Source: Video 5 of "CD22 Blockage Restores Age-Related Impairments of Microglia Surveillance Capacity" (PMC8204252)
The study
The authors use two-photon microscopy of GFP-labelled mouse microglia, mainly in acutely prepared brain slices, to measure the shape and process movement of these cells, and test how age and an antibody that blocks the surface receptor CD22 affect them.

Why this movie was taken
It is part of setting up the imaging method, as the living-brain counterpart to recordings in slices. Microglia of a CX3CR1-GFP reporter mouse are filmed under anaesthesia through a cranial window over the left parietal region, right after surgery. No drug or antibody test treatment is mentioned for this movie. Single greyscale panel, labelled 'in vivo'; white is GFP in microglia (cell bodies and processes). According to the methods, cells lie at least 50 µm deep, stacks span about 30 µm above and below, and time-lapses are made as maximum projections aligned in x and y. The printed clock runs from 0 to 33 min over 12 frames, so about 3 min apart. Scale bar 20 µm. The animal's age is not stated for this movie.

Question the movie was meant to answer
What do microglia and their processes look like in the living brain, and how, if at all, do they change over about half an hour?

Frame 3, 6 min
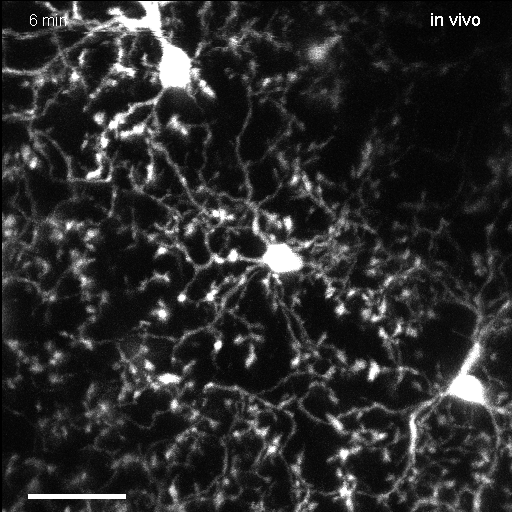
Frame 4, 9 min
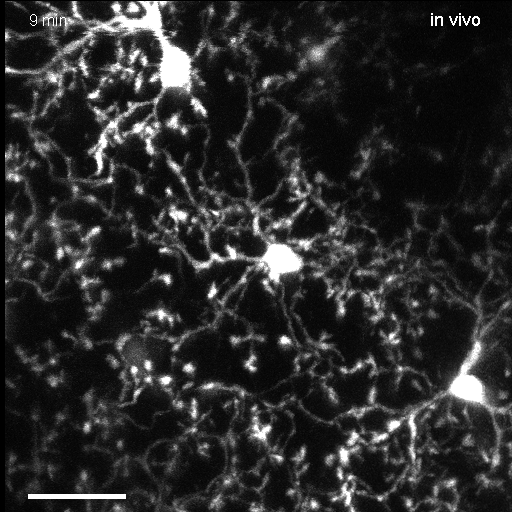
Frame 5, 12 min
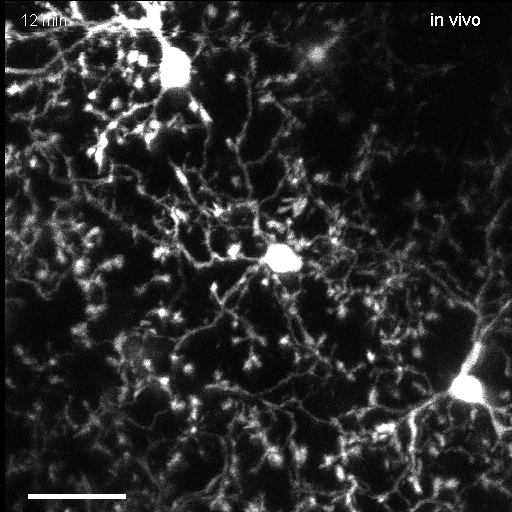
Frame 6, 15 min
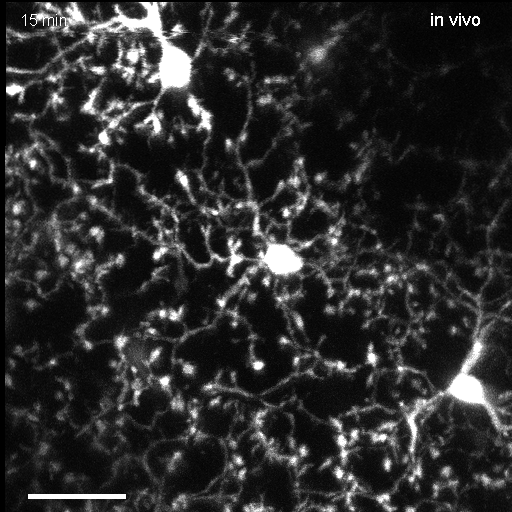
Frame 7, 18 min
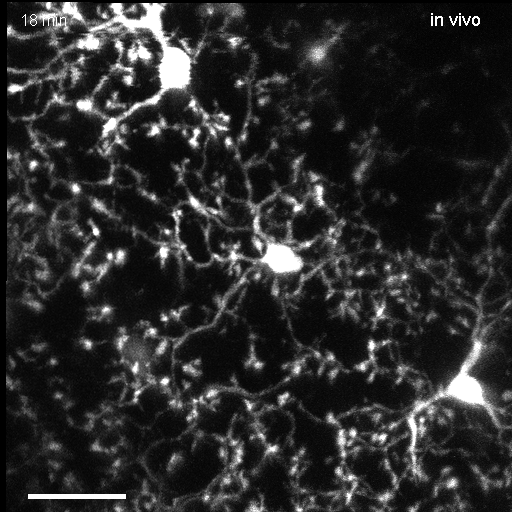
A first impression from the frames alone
The long withdrawal begins after apparent contact with the neighbouring cell, which suggests contact repulsion. Frames: the central cell's thin process seems to run into the upper cell's twigs at 6 min. It is broken there at 9 min and ends in a free club by 12 min. The club pauses for one interval, then withdraws about 15 µm along its own path until only a trace is left at 30 min. Nearby endings sprout and shrink in place without such a long retreat. Established knowledge: microglia hold largely separate territories and are thought to avoid one another, but the contact event that triggers retreat is rarely followed in vivo. Inference: the order contact, break, swelling, pause, retrieval is what contact-dependent repulsion would give. It is a single event, and the contact may be only an overlap in projection.

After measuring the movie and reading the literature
Brain immune cell arm withdraws after possible touch
In a living mouse brain, one thin arm of a microglial cell seems to meet a neighbour's arm, parts from it within three minutes and is pulled back about 18 µm, but the space around it had already begun to empty before the meeting, so the touch cannot be named as the cause.

The two decisive tests cannot be run here: whether the strands meet in depth, and whether tips that touch a neighbour withdraw more often than tips that do not. The one available test of cause, the timing of the surrounding loss, came out against contact as the starting event.

What is seen, in one event in one animal, is clear. At 6 min an unbroken strand joins the central cell to the upper cell's twigs, and it is the only frame in which the whole path stays above grey level 60. By 9 min it has thinned near the upper cell with a swelling behind the break; by 12 min the gap is at background. The club pauses once, then runs back along its own path, about 18 µm by 27 min, with a trace at 30 min. Registration and brightness are steady. The first reader's observation holds, except that the swelling appears with the break.

The interpretation is not established. The strip between the two cells loses nearly all its GFP. With the strand and a second bridge masked out, its filled area had already dropped from 39% to 23% by 6 min, before the break, and reached 4% by 15 min. Many twigs were therefore leaving that patch already. Apparent contact is also common: 64% of border pixels lie within 1 µm of GFP, the two cell bodies are linked in projection in 12 of 12 frames, and the link was nearly as strong at 0 min (59) as at 6 min (66). In favour of repulsion, the neighbour's facing stub shortens by about 4 µm and the strand is the strongest link of the movie. A second bridge breaks too, but it is weaker, flickers, and its fragment later regrows, so it supports neither side.

A slice recording shows a comparable withdrawal of about 14 µm and emptying of similar depth, though its tip also began near a neighbour. Four zones in this field lose a similar amount, this strip the most.

The source paper uses the movie for a pooled motility comparison only. Mutual repulsion of microglial processes is an existing hypothesis, and brief contacts read that way have been filmed in culture (PMC12157663). What remains is a well-resolved in vivo example, most simply read as ordinary retraction in a patch that was emptying. The original stacks and two-colour neighbours would decide.

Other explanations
Contact-dependent repulsion of this one process: about 18%. For: join at 6 min, break and swelling at 9, both facing ends shorten. Against: n = 1; neighbouring twigs were going beforehand; the projected link was already 59 at 0 min without retreat. A second, weaker bridge at the border (lowest signal 39, 25, 36, 46, 30, 14 from 6 to 21 min) comes and goes, and its upper-left fragment withdraws about 8 µm but then regrows about 3 µm by 33 min. By the threshold of 60 used for the subject, that bridge was never whole, so it is neither a clean repeat nor a clean counterexample. The same holds for the lasting strand toward the right-hand cell (lowest signal 23-47).
Overlap in projection with no meeting: part of the best explanation; about even odds. For: about 60 µm of depth collapsed. Against: a smooth continuous strand at 6 min.
Focus or depth drift: about 4%. Against: cell bodies and nearby processes stay sharp, field mean steady, the club travels along its own path.
Severing or transfer of process material: about 3%. For: break is not at the joining point. Against: fast extension of the tip (about 7 µm in 3 min) gives the same frames.

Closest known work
Nearest opened: PMC12157663. It states the hypothesis that neighbouring microglia mutually repel, citing Nimmerjahn 2005 among others, and filmed mostly brief process contacts in mixed glia culture, read as contact-dependent repulsion; recombinant CD72 lengthened them. Same: brief contact then separation. Differs: culture, many contacts, a perturbation. 
PMC8608893 (opened): retinal microglia spacing modelled by contact repulsion; slow extension, quick retraction. Differs: retina, spacing over hours. 
PMC8430210 (opened): review of glial tiling, with contact-dependent repulsion as a possible mechanism. 
PMC6513965 (abstract only): in vivo motility under anaesthesia. Nimmerjahn 2005 could not be opened. 
Left as new: one tracked in vivo withdrawal with its club, pause and emptying surroundings; no new mechanism.

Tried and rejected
Drift, bleaching and splicing as causes: rejected. 
My earlier reading that the emptying starts with the break: withdrawn; with both bridges masked it starts by 3 min. 
Repulsion acting on a whole border zone: withdrawn for the same reason. 
Second bridge as a repeat: withdrawn, weaker than the subject and followed by regrowth. 
Contact-free control: the Video 4 arm begins close to a neighbour's process; the upper cell's left club in this movie (about 6 µm) also overlaps another strand; neither is clean. 
Emptying as peculiar to this movie: over 8 frames Video 4 reaches a ratio of 0.31, main 0.42, Video 9 0.60, so it is not.
Counting contact against no-contact retreats: abandoned, since projected proximity is too common.

